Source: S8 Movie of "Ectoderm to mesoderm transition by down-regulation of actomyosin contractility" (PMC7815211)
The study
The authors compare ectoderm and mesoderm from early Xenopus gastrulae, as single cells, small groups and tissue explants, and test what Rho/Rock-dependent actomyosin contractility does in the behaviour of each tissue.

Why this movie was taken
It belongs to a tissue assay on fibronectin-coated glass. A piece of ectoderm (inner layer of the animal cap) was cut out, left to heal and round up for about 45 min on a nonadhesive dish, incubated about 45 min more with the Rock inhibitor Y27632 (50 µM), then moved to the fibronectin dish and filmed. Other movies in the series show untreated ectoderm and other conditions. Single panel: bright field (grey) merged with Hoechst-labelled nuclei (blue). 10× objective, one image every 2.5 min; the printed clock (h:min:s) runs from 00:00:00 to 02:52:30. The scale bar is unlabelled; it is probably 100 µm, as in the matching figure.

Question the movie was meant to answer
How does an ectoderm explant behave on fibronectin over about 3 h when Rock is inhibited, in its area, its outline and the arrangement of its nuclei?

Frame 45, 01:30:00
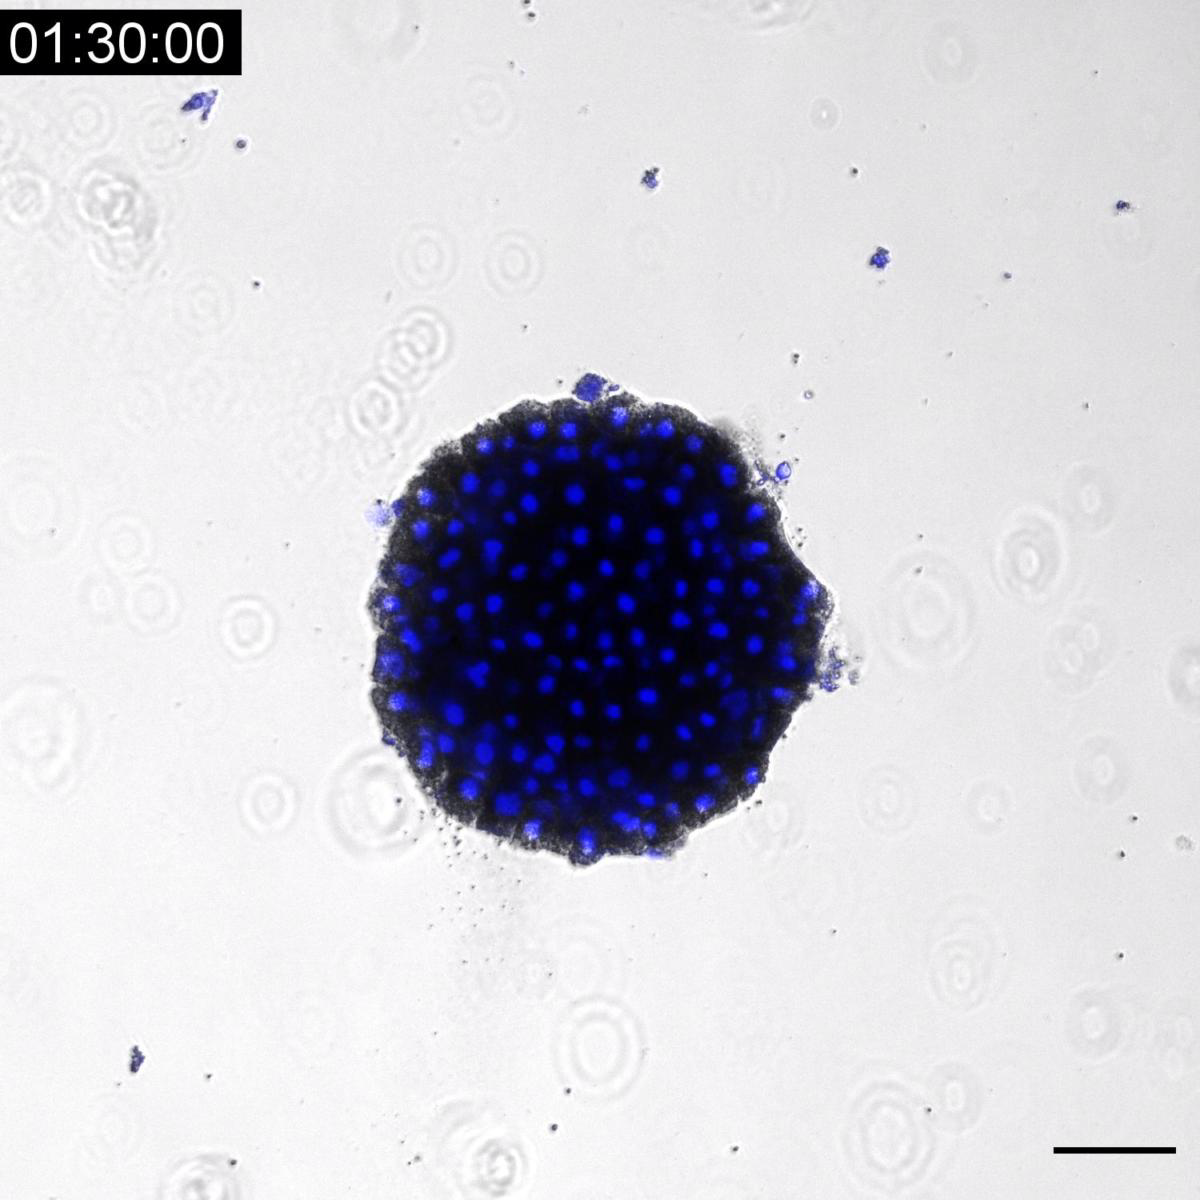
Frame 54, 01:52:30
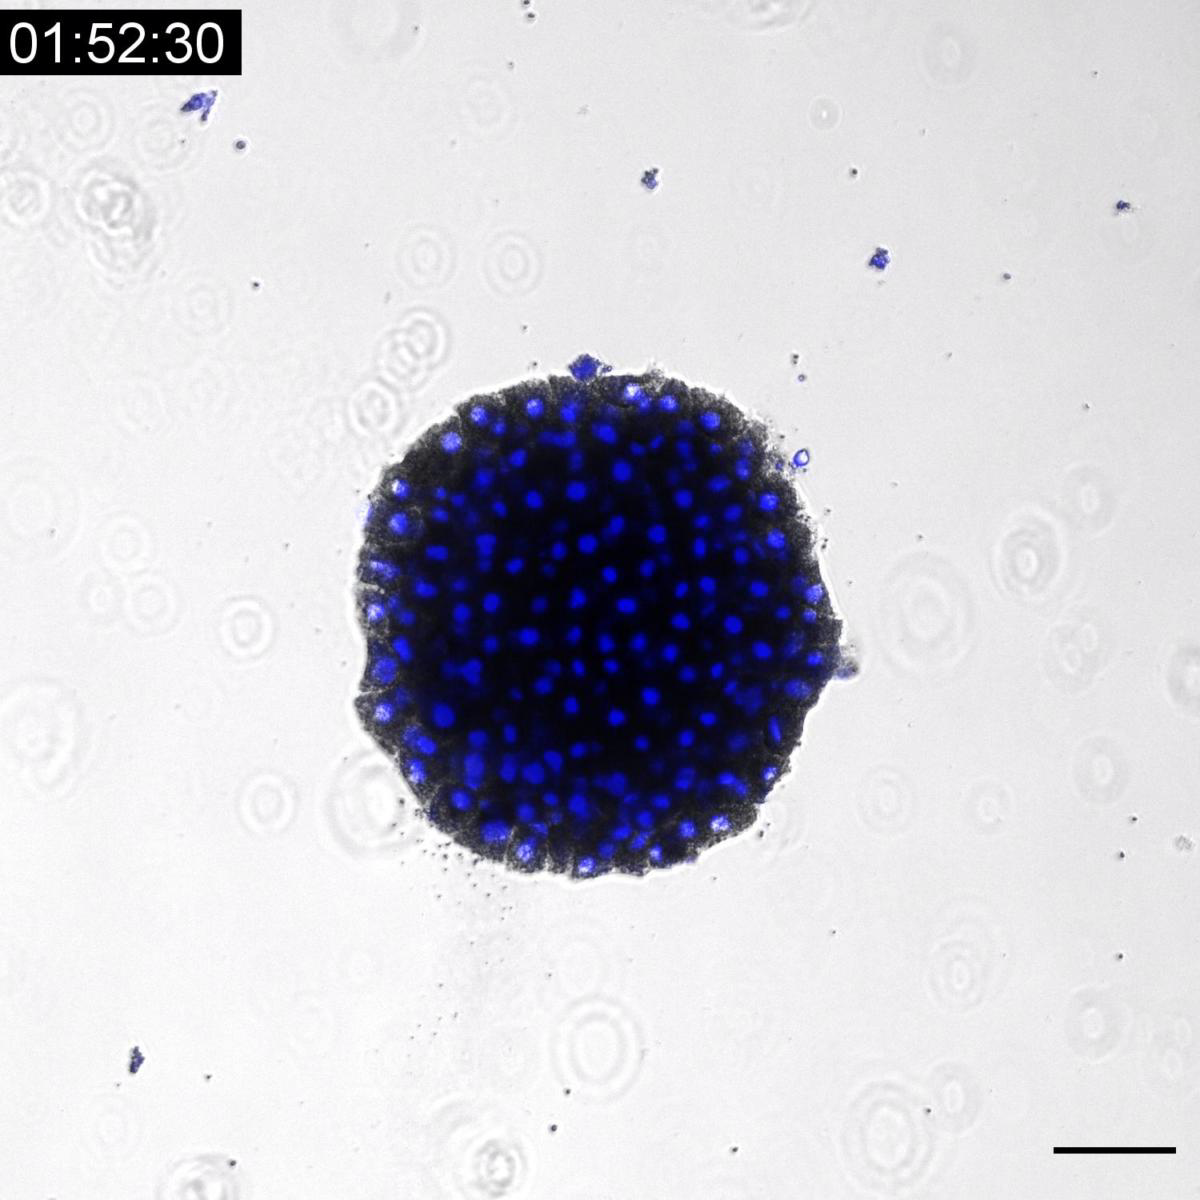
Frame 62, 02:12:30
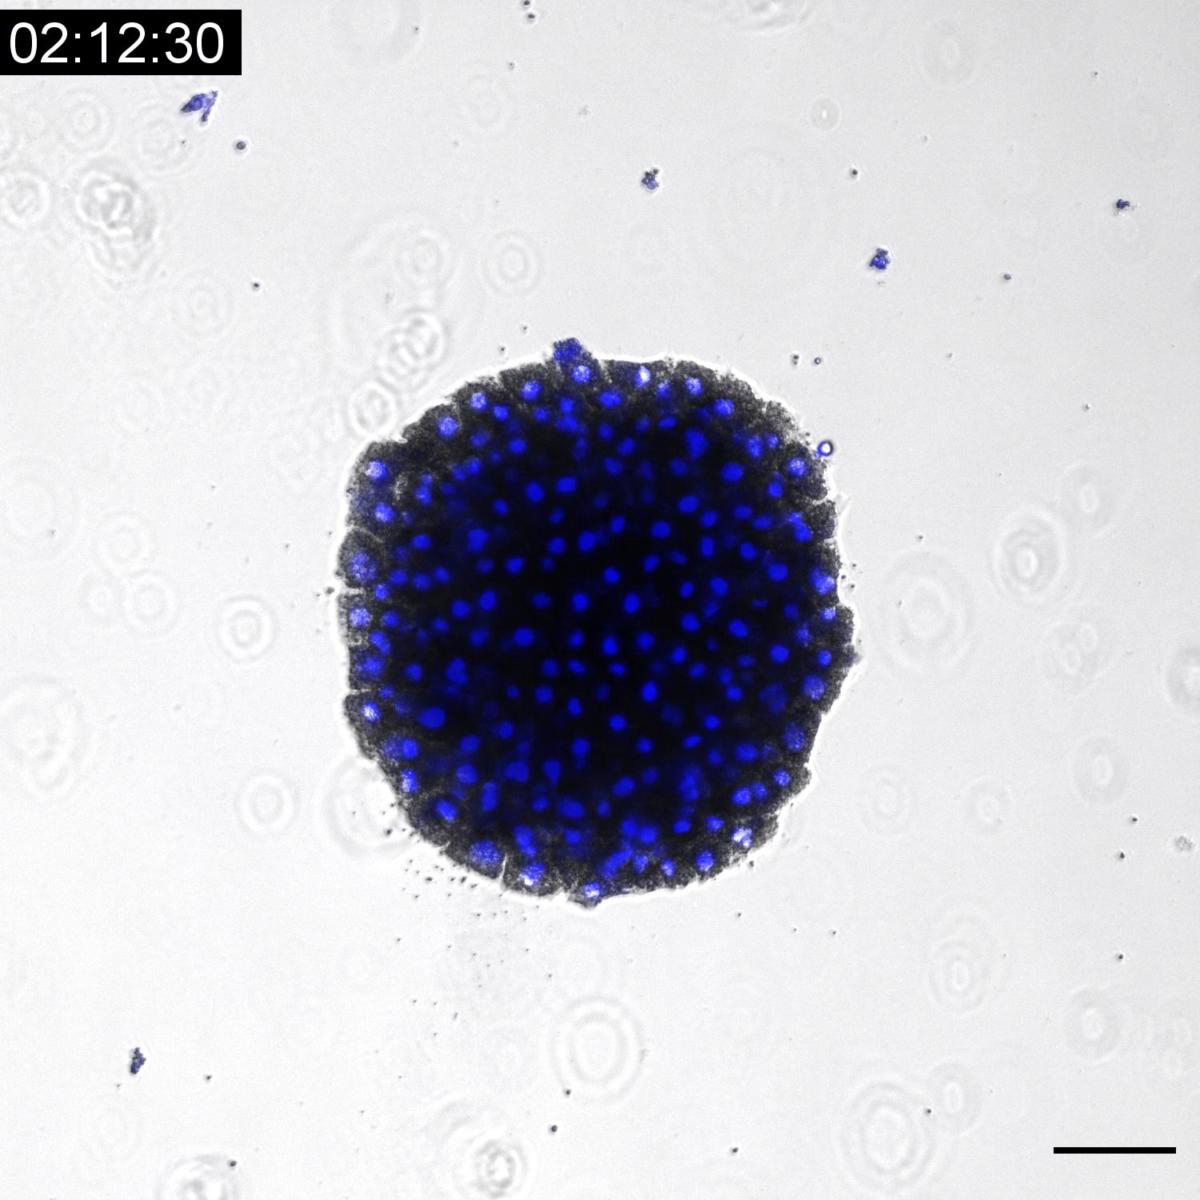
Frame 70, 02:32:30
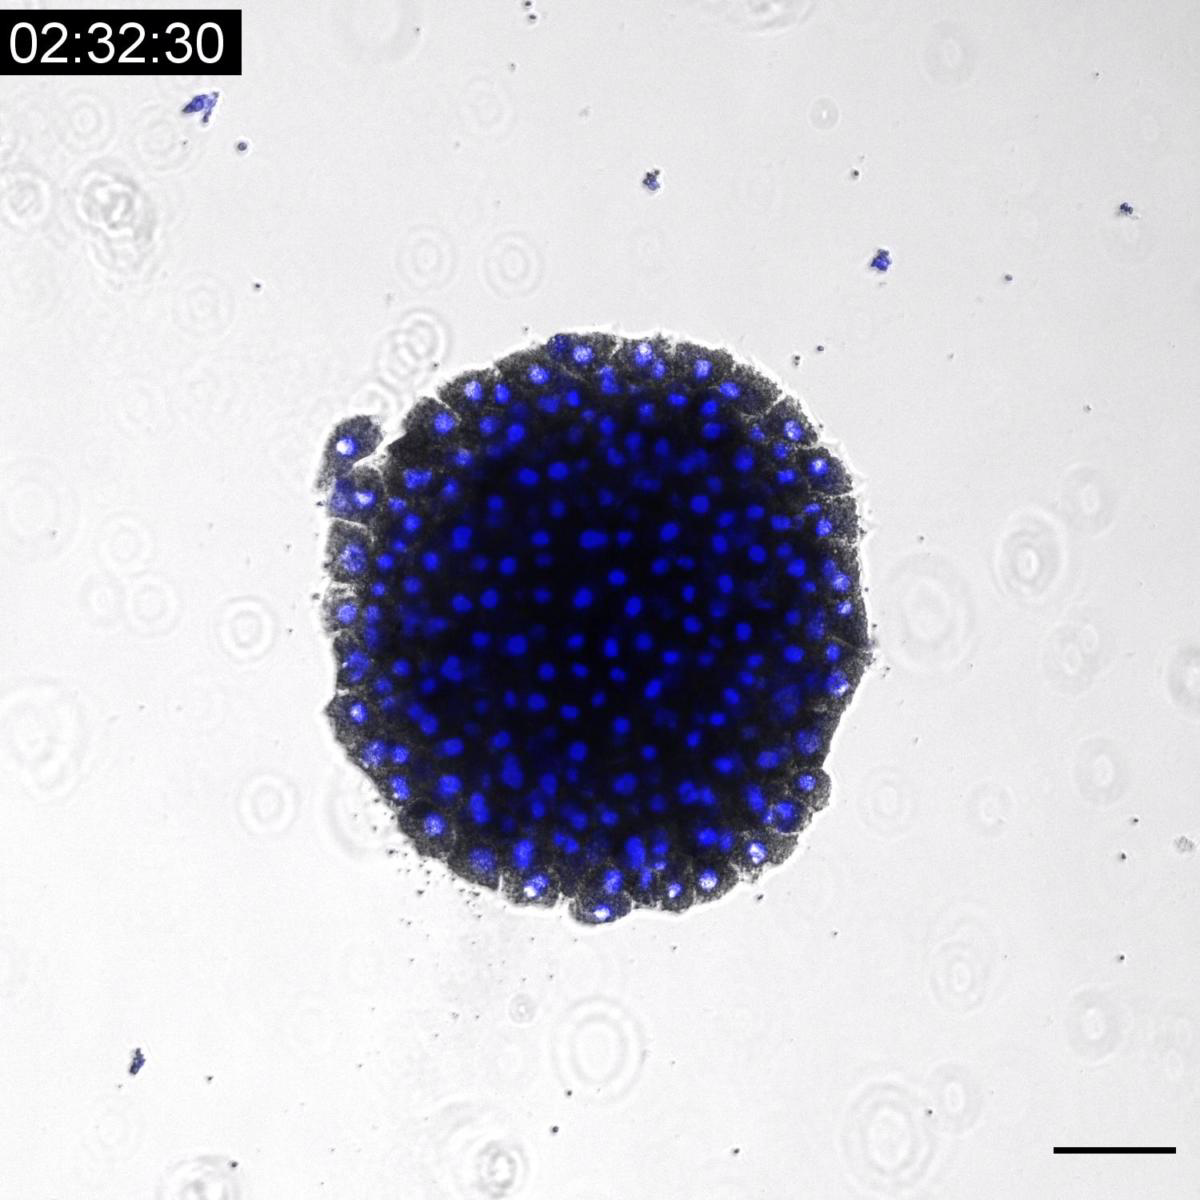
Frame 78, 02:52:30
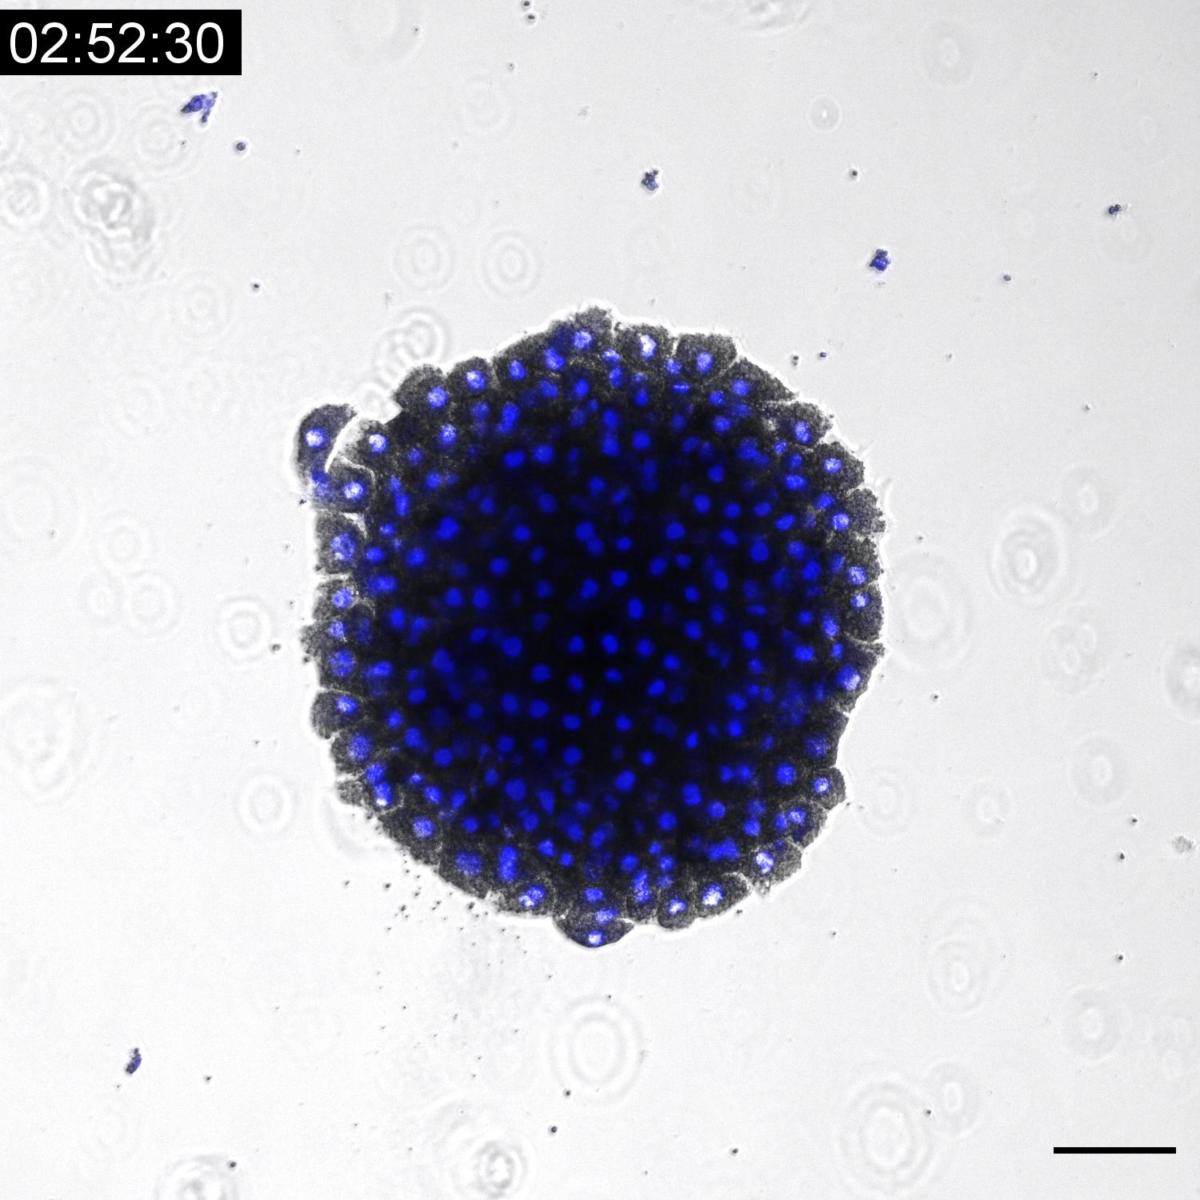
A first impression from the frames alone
Dim nuclei appear in the gaps as the basal layer expands, suggesting that deep cells insert with Rock inhibited. Seen: central Hoechst nuclei move apart while keeping their neighbours. Spacing hardly falls, because faint nuclei appear between bright ones from about 01:37 and many gain contrast in place. Established: radial intercalation thins and widens the animal cap in the embryo. Inference: deep cells may be joining the fibronectin-contacting layer without full Rock activity, so the explant may recruit cells as well as stretch them. The untreated explant's central nuclei also spread, so Rock may limit the margin more than this inner process. Focus drift and cell division are live alternatives.

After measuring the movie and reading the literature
Rock-inhibited ectoderm adds cells to its base
In one filmed ball of frog ectoderm spreading with Rock blocked, faint nuclei appear between the bright ones at its base and slowly brighten, which fits the intercalation the authors already measured; whether these cells reach the surface below was not seen, and one untreated ball shows a similar gain.

Depth was not recorded, so whether the new nuclei come from deep cells and touch fibronectin is untested. What is seen comes from one explant.

The reader saw central basal nuclei of a Rock-inhibited explant drift apart while faint nuclei appeared between them. The pixels bear this out. From 30 to 172 min the outline area doubles and detected nuclei go from 127 to 260. A patch carried along with its own nuclei, starting at 90 px radius, grows 2.17-fold while its nuclei go from 22 to 50, so spacing hardly changes. In the innermost tracked hull the gain is small, 21 to 26, and 94 of 148 new tracks start within 80 px of the edge: insertion is stronger away from the very centre. Of 25 new central nuclei, 22 more than double in contrast, at different times, while established nuclei do not brighten. Several can be followed by eye from before the time the reader gave. Simulated nuclei without net motion give no such expansion.

A focus shift should brighten all nuclei together, though slow focus drift exists. Division should give bright close pairs; 1 of 25 fits. Second-layer nuclei showing through thinning tissue cannot be excluded. Deep cells joining the basal layer is the best account, about 80%.

This is the paper's result. Fig 9N plots the rise in basal nuclei for this condition, about twofold, and calls it intercalation; Fig 9M shows unchanged spacing; the text says so too. Emergence of deep Xenopus ectoderm cells into an imaged layer is known.

The reader's link to Rock is weaker. In the one untreated explant, outline and total count barely rise, yet a tracked patch doubles in area and goes from 40 to 84 nuclei. That favours the reader's aside that Rock limits the margin more than the inner process. But much counts against leaning on it: unstable focus, most new tracks born in that period, 13 of 44 looking division-like, and signs of late adhesion. Loss of tracks at the rim occurs in the treated explant as well (60 of 98, against 72 of 96), so it does not show turnover. Known recirculation in confined aggregates is the nearest parallel. Among other movies the gain is clear in two of four, weak with Shirin and disputed with Rnd1, where two methods disagree.

Scored low because the paper reports it; tracking the other control explants in depth would settle the rest.

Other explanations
1. Focus drift (about 8% as main cause in S8). Against: births spread over time; established nuclei do not brighten together; their half-maximum area is 180 px at frame 21 and 168-202 later. For: background sharpness rises 2.3->3.6.
2. Second-layer nuclei showing through thinning, opaque tissue without insertion (about 10%). For: explant thins as it spreads (inference), and some newcomers were already faintly visible. Against: newcomers reach 32-36 against 46-50 for established ones and sit in gaps. Not excluded without depth.
3. Division (below 5% in S8). 1 of 25 new tracks is born bright beside another nucleus. In S7 it is 13 of 44 and in S9 7 of 58 by the same crude test, so it may matter there.
4. Flattening of a curved underside. A 60-px cap on a 175-px sphere has about 3% more area than its projection (my geometry), against 79-101% measured.
5. Rim recruitment only. Rejected as sole source by patches that gain nuclei, but 94 of 148 new persistent tracks start within 80 px of the edge, so the rim zone supplies most.

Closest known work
PMC7815211 (opened, source): same assay and conclusion, from totals at two times.
PMC4865533 (opened, passages): Xenopus deep ectoderm cells intercalate radially ex vivo, seen as newly emerging cells in the imaged layer, driven by C3a chemotaxis; it cites fibronectin-driven intercalation. Differs: outer face imaged; no Rock test in the passages read.
PMC11285874 (opened, passages): aggregates confined on fibronectin islands flow outward at the base and back inward above. Nearest to the untreated S7 pattern; differs in cell type and imposed boundary.
PMC4893800 and PMC3744077 (not opened, abstracts only): radial intercalation in mouse skin and zebrafish epiboly.
Left as new in S8: only the time course of newcomers, a detail of a reported result. Left as possibly new: interior gain in one untreated explant.

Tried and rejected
Fixed-disc count (43->36): does not follow tissue that flows out. Dense optical flow gave no output. Rnd1 S9: the two methods disagree, so it is not counted as a repeat. Rim loss as a sign of turnover in the control: dropped, since S8 shows it too. The null simulation covers random jitter and dropout, not newcomers appearing in gaps. Neighbour identity not measured. S11, S13 and S14 not opened.

